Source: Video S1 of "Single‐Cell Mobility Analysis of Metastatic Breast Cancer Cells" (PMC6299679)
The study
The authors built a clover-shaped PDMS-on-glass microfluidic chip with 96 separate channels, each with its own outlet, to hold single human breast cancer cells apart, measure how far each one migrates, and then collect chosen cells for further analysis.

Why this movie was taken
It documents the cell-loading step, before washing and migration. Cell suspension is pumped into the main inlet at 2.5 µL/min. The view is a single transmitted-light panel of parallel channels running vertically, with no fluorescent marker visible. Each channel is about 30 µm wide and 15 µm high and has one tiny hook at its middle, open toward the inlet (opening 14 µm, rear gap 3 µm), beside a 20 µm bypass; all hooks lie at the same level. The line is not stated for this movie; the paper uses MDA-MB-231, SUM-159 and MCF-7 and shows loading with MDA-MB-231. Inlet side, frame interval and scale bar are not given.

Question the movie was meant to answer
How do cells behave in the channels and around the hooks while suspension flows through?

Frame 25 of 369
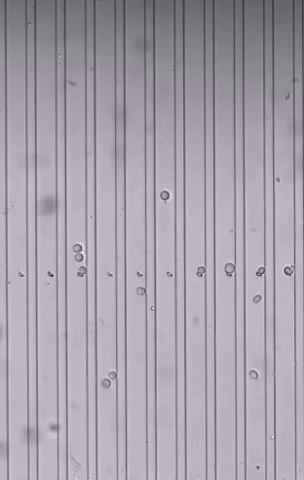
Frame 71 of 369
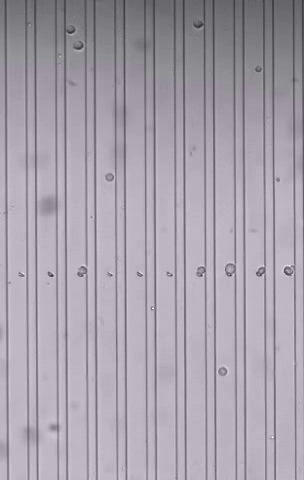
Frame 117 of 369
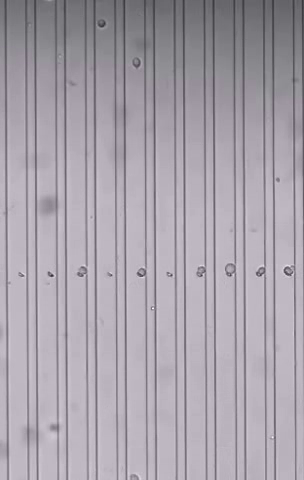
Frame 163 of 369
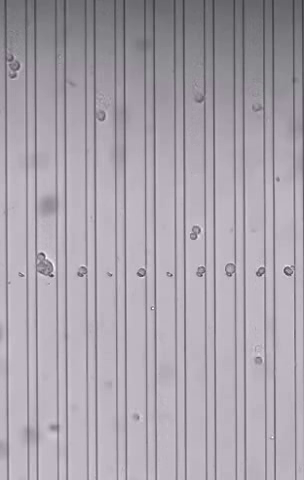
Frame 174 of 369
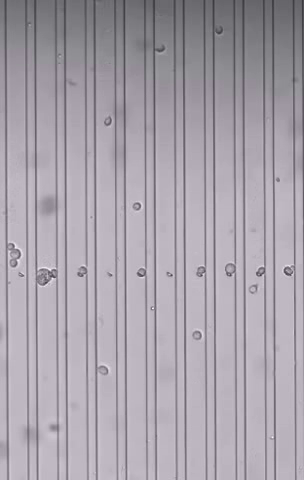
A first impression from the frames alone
Captives of similar size differ in whether they stay or squeeze out. The fifth hook loses one cell (24) and holds another of similar size from about 91. A cell about 16 µm across creeps about 6 µm and bulges before leaving the first hook (about 309-326), while one about 16 µm across stays on the eighth hook for the rest of the movie and one about 17 µm stays on the first. Slow creep followed by sudden release is how a viscoelastic cell under constant pressure enters a narrow gap. The hooks may therefore act as an unintended stiffness filter, enriching stiff cells before a migration test. Softness has been linked to invasiveness in several cancer lines, so the bias could matter. Hook defects, local pressure and seating depth remain rival explanations.

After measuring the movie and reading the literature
Some trapped cells slip past their hooks
During loading, 3 single cells that sat on hooks in this one movie slowly sank and slipped past, at 3 of the 10 hooks in view, but nothing in the movie tells whether the cell's softness, its size, its seating or the hook itself decided which cells left.

The deciding tests come first, because they are missing. Nobody measured the stiffness of these cells or the height and seal of these hooks, and each hook met very few cells. The cause is therefore untested.

What is seen is solid. Of 12 single cells seated on 10 hooks, 3 left and 9 stayed. The hook 1 cell arrives at frame 308, sinks about 5-6 µm and is gone at 326. The hook 4 cell sits from 319 to 325. The hook 5 cell, there from the first frame, leaves at 24, and its successor stays from about 91. The cells are less alike than the first reader said: hook 1 lost a cell of 8-8.5 px and holds one of 9.5-10 px, the latter watched for only 26 frames and still sinking. In all 3 losses the cell's middle had reached the hook's middle just before release, as geometry would give.

A hook or seating effect is my leading guess, at about 45%. The three hooks that lost a single cell are the three faintest of six seen empty, a post hoc ranking with one near tie. Hook 4 kept none of 4 cells that seated on or crossed it, including small cells like those hooks 5 and 6 keep. A rough pressure estimate also makes a 3 µm squeeze look hard at this flow, though the formula is extrapolated and the flow split assumed.

Several measurements go against that guess. Hooks 1 and 5 each kept a later cell. The cell now on hook 1 covers its hook as fully as the lost ones did. The lower-rim darkness of all ten hooks does not sort by loss, and the rear gap could not be measured. Two of the 3 cells left towards the gap side, which suits squeezing. Hook 5 lost a larger cell and kept a smaller one, the single pair that favours a cell property such as softness.

Hooks 1 and 4 released together, but free cells in three channels show no surge. Repeated frames make the creep look stepped. A cluster at hook 2 left by the bypass and is not a squeeze.

The paper plots only end-point yield, and I found no discussion of escape. Escape of trapped cancer cells, set by size, stiffness and gap, is published in PMC10538085. Only the possible bias for a migration test would be new, and it is untested.

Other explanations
1. Cell stiffness decides (the reader's reading), about 25%. For: 1 of 2 same-hook pairs, where hook 5 lost the larger cell A and kept the smaller B; A shows a growing bulge at lower right, frames 14-23, towards the gap; hook 4 and 5 cells leave on the gap side. Against: no stiffness readout; A's arrival unseen; the other pair (hook 1) is confounded by size and cut off by the movie's end; retained cells creep too.
2. Size alone, about 15%. For: hook 1 A smaller than hook 1 B and hook 8's cell. Against: hook 5 goes the other way; 6 px cells pass hook 4 but stay on hooks 5 and 6.
3. Flow or pressure surge, about 5%. For: hooks 1 and 4 release in the same interval, 325-326. Against: free cells in 3 of 3 measurable channels (1, 5, 9) moved 18, 70, 36 px then, against 21, 64, 42 px at 321-322. A surge confined to a single channel is not excluded.
4. Display artefact, under 5%. Repeated frames distort timing, but all 3 released cells are seen downstream.
5. A mixture of these, about 5-10%.

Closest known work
Nearest, opened: PMC10538085 (passages read). Same: trapped cancer cells (A549) filmed 'de-trapping' from a gap; loss depends on cell size, stiffness and gap, Pc = 0.027·E·(a/g)². Differs: 4-10 µm pillar gaps, rigid-trap model, no migration assay. Left as new: only the untested idea that such loss biases a migration assay.
PMC10015900 (passages read): single-cell migration chip with V-shaped hooks; no escape or stiffness bias in passages read.
PMC5762897 (word search): migration chip; no trap-escape bias in passages returned.
Abstract only: PMC4667223, filtration through pores reads out deformability; PMC10786721, breast cancer cells in constrictions.

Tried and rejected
Common flow surge at the paired release: free-cell steps ordinary in 3 channels. Size as sole cause: the hook 1 and hook 5 pairs disagree. Rear-gap width per hook: unreliable, wall shadow. Lower-rim darkness of all ten hooks: does not sort by loss. Hook 2's cluster as a fourth squeeze-through: it left through the bypass. Full-frame duplicate test found none, but free-cell positions show many repeats, so dwell is given in frames only. Ring fits that locked onto walls (several at 5 px, e.g. frames 296-300) or onto a following cell (hook 5 frame 91) were discarded. The other movies contain no loading.

